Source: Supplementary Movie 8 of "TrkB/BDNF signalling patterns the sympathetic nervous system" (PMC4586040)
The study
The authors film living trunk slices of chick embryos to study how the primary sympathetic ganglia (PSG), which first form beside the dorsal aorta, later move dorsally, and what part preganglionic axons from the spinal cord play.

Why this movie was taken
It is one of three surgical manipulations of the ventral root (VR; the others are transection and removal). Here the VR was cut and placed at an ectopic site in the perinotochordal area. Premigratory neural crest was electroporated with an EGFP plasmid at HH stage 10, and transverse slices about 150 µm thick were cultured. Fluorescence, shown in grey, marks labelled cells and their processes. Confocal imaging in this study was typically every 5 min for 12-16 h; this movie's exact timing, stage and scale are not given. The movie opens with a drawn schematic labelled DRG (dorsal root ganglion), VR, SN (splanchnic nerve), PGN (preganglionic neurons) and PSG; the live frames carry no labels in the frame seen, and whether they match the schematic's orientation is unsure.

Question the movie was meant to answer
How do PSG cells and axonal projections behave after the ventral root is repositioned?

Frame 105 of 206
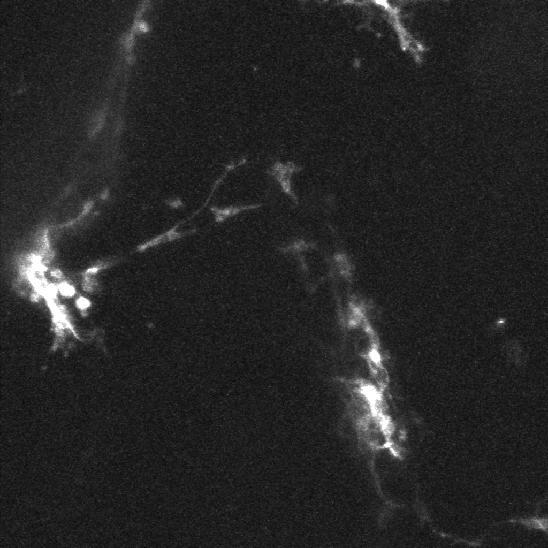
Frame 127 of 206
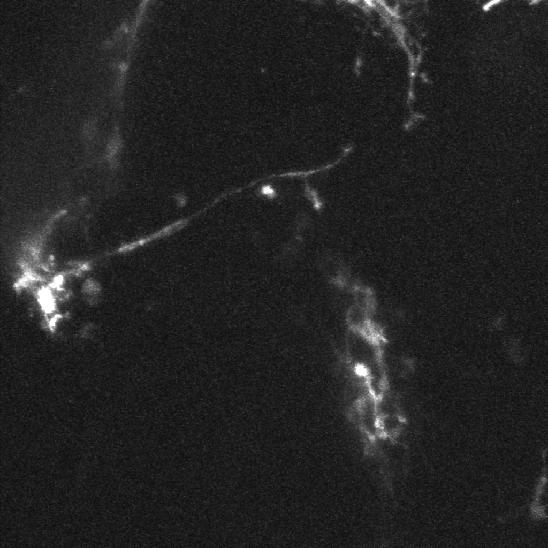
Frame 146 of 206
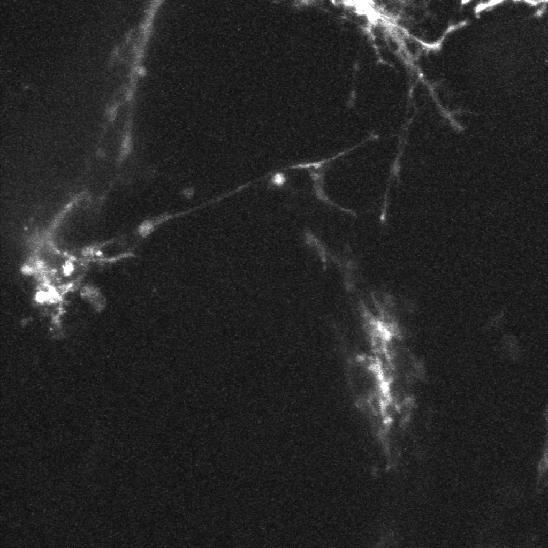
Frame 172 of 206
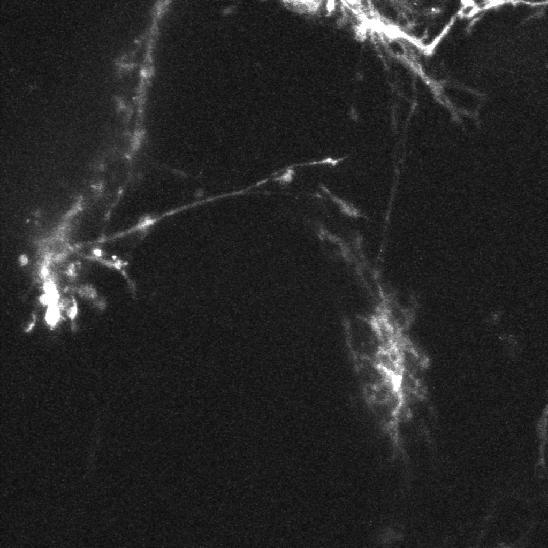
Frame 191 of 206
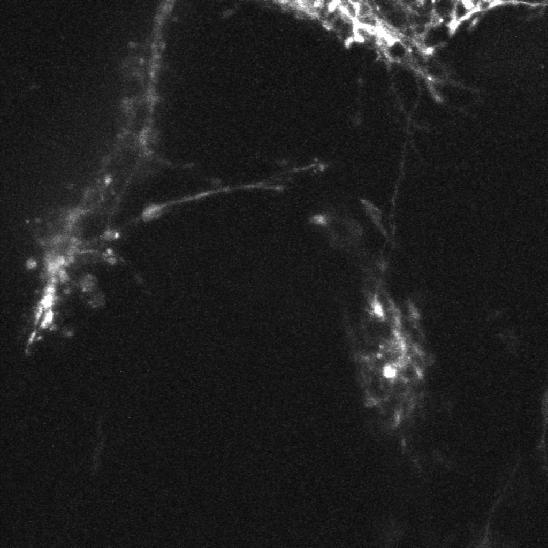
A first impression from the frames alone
The VR process may reach the ganglion by stepping-stone contacts with single scout cells. Seen: the VR process arrives near the bridge tip and sends a side arm to it (135-141). Its main tip then meets the process lowered by the veered-off cell (147) and meets it again on the shaft (165). It next runs along the slim leading PSG cell (165-170) and merges with the ganglion's apex (172). Each partner lies closer to the ganglion than the last. Established: guidepost cells and intermediate targets guide axons in other systems. Inference: scout PSG cells may capture the root process and hand it on in steps, so a smooth gradient would not have to act alone. The background schematic shows a cue and mutual extension but no relay. Chance encounters along a straight path and overlap in depth are the main alternatives.

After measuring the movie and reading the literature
Nerve process meets scout cells before the ganglion
In one chick slice with a moved nerve root, one growing process from the root appears to touch outlying cells on its way to a sympathetic ganglion, but nothing in the movie shows that those cells guide it.

The tests that would decide this, ablating a scout cell, resolving depth and labelling root and crest in different colours, cannot be run on a published projection. The one test that could be run, whether tip speed and heading change at contacts, gave a mixed answer.

The question is whether a process from a displaced ventral root reaches the sympathetic ganglion by stepping from one outlying cell to the next. Here there is one process in one movie.

Three apparent contacts are present. The side arm and bridge tip join at frames 136, 138 and 141 (3.0-4.2 background SD), and the veered-off cell joins at 164-170 in six of seven frames (up to 9 SD); empty tissue gave at most 0.8. That null is lenient, since up to 2.2 SD was found where no junction is visible. The tip then runs along a slim cell and merges with the apex at about 170-172.

They do not form a clean relay. At the first contact the leading tip had already passed, and the arm was gone by 145. The firm second contact lay on the shaft, behind the tip, and parted by 172. Only the third is clearly at the tip, and that cell is already continuous with the ganglion. The path is nearly straight (tortuosity 1.12) with no sharp turn towards a partner.

The tip slowed from 4.8 to 0.7 px per frame at 145-163 and then advanced at 10 px per frame about when the second cell joined. This is weak support. The pause depends partly on the tracking start point; a slow spell at 131-135 and fast spells at 127-131 and 143-146 occurred without a firm join; and a branch touching nothing labelled stopped at about the same time. A frame hold does not explain it.

Of five other movies, two show a root process crossing a gap. Neither shows a relay; Movie 5 shows one meeting with a lead cell, and in Movie 7 the process crosses without visible contact with ganglion protrusions.

The source paper already reports mutual extension and contact with individual ganglion cells (Fig. 3i), and gliding along ganglion protrusions, but no order, pause or speed. Growth-cone pausing at intermediate targets is known, for example in C. elegans.

Mutual extension and meeting is most likely (65%, inference); guidance by mobile scout cells is possible but untested (10%). That the process is a preganglionic axon is also inferred.

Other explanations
1. Stepping-stone guidance by scout cells (about 10%). Its tests (ablation, z separation, consistent tip response at contacts) could not be run, or for tip response came out mixed. For: partners lie progressively nearer the ganglion; restart near the join at 164. Against: 2 of 3 contacts are not clearly at the leading tip; contact 1 is lost by 145; no sharp turn; similar slow and fast spells occur without contact; 0 of 2 informative other movies show it.

2. Overlap in depth or chance crossing (about 15%). For: no z information; the joining measure gives up to 2.2 SD where no junction is visible. Against: the contact 2 junction is at least 4 SD in 6 of 7 frames; not decisive, since overlap could also do this.

3. Other causes, such as an unlabelled substrate or cell leading the process (about 10%). For: only some cells are labelled; the Movie 7 process turns with no visible PSG contact. Against: nothing direct.

Speed change alone: spontaneous pausing or a shared change in the tissue is at least as likely as a contact effect. For: slow spell at 131-135 before contact; the untouched branch stops at about 146. Against: the untouched branch never restarts, one branch against one.

PSG cells tracking the process, rather than guiding it, is a form of the best explanation: the second cell's process lengthens before contact.

Frame hold or splice as cause of the plateau: rejected.

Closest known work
PMC4586040 (source, opened): nearest. Same movie; mutual extension, contact with individual PSG cells, gliding to cell bodies. Left as new: only the order and the brief duration of these contacts and the uneven tip speed, in one process.

PMC11888602 (opened at passages): C. elegans growth cones stall at a fixed intermediate target and then grow on; it also summarises grasshopper guidepost ablation. Same kind of idea, with genetics; differs in animal and in the target not being migrating cells.

PMC13753874 (opened at passages): zebrafish inner-ear pioneer axons make dynamic contacts, retract, then stabilise on target cells; different system.

PMC6240312 (opened at one passage): mouse preganglionic axons are required by chromaffin precursors; opposite direction of dependence.

PMC11329663 (opened at passages): mouse motor nerves direct sympathetic development; no scout contact in the passages read.

PMC4505395 (search abstract only): review of guidepost cells.

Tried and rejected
Thresholded component tracking failed because the dim shaft broke up, and gap-tolerant detection failed after about frame 140. Tip positions are therefore partly hand-read and partly the brightest terminal spot, and the pause depends on that choice. Splice or frame hold was rejected as the cause of the plateau. Kymographs of Movies 5 and 7 were too saturated for a speed comparison. Movies 4, 6 and 9 do not test the relay. Six searches of open-access abstracts found no report of crest cells acting as moving guideposts for preganglionic axons.

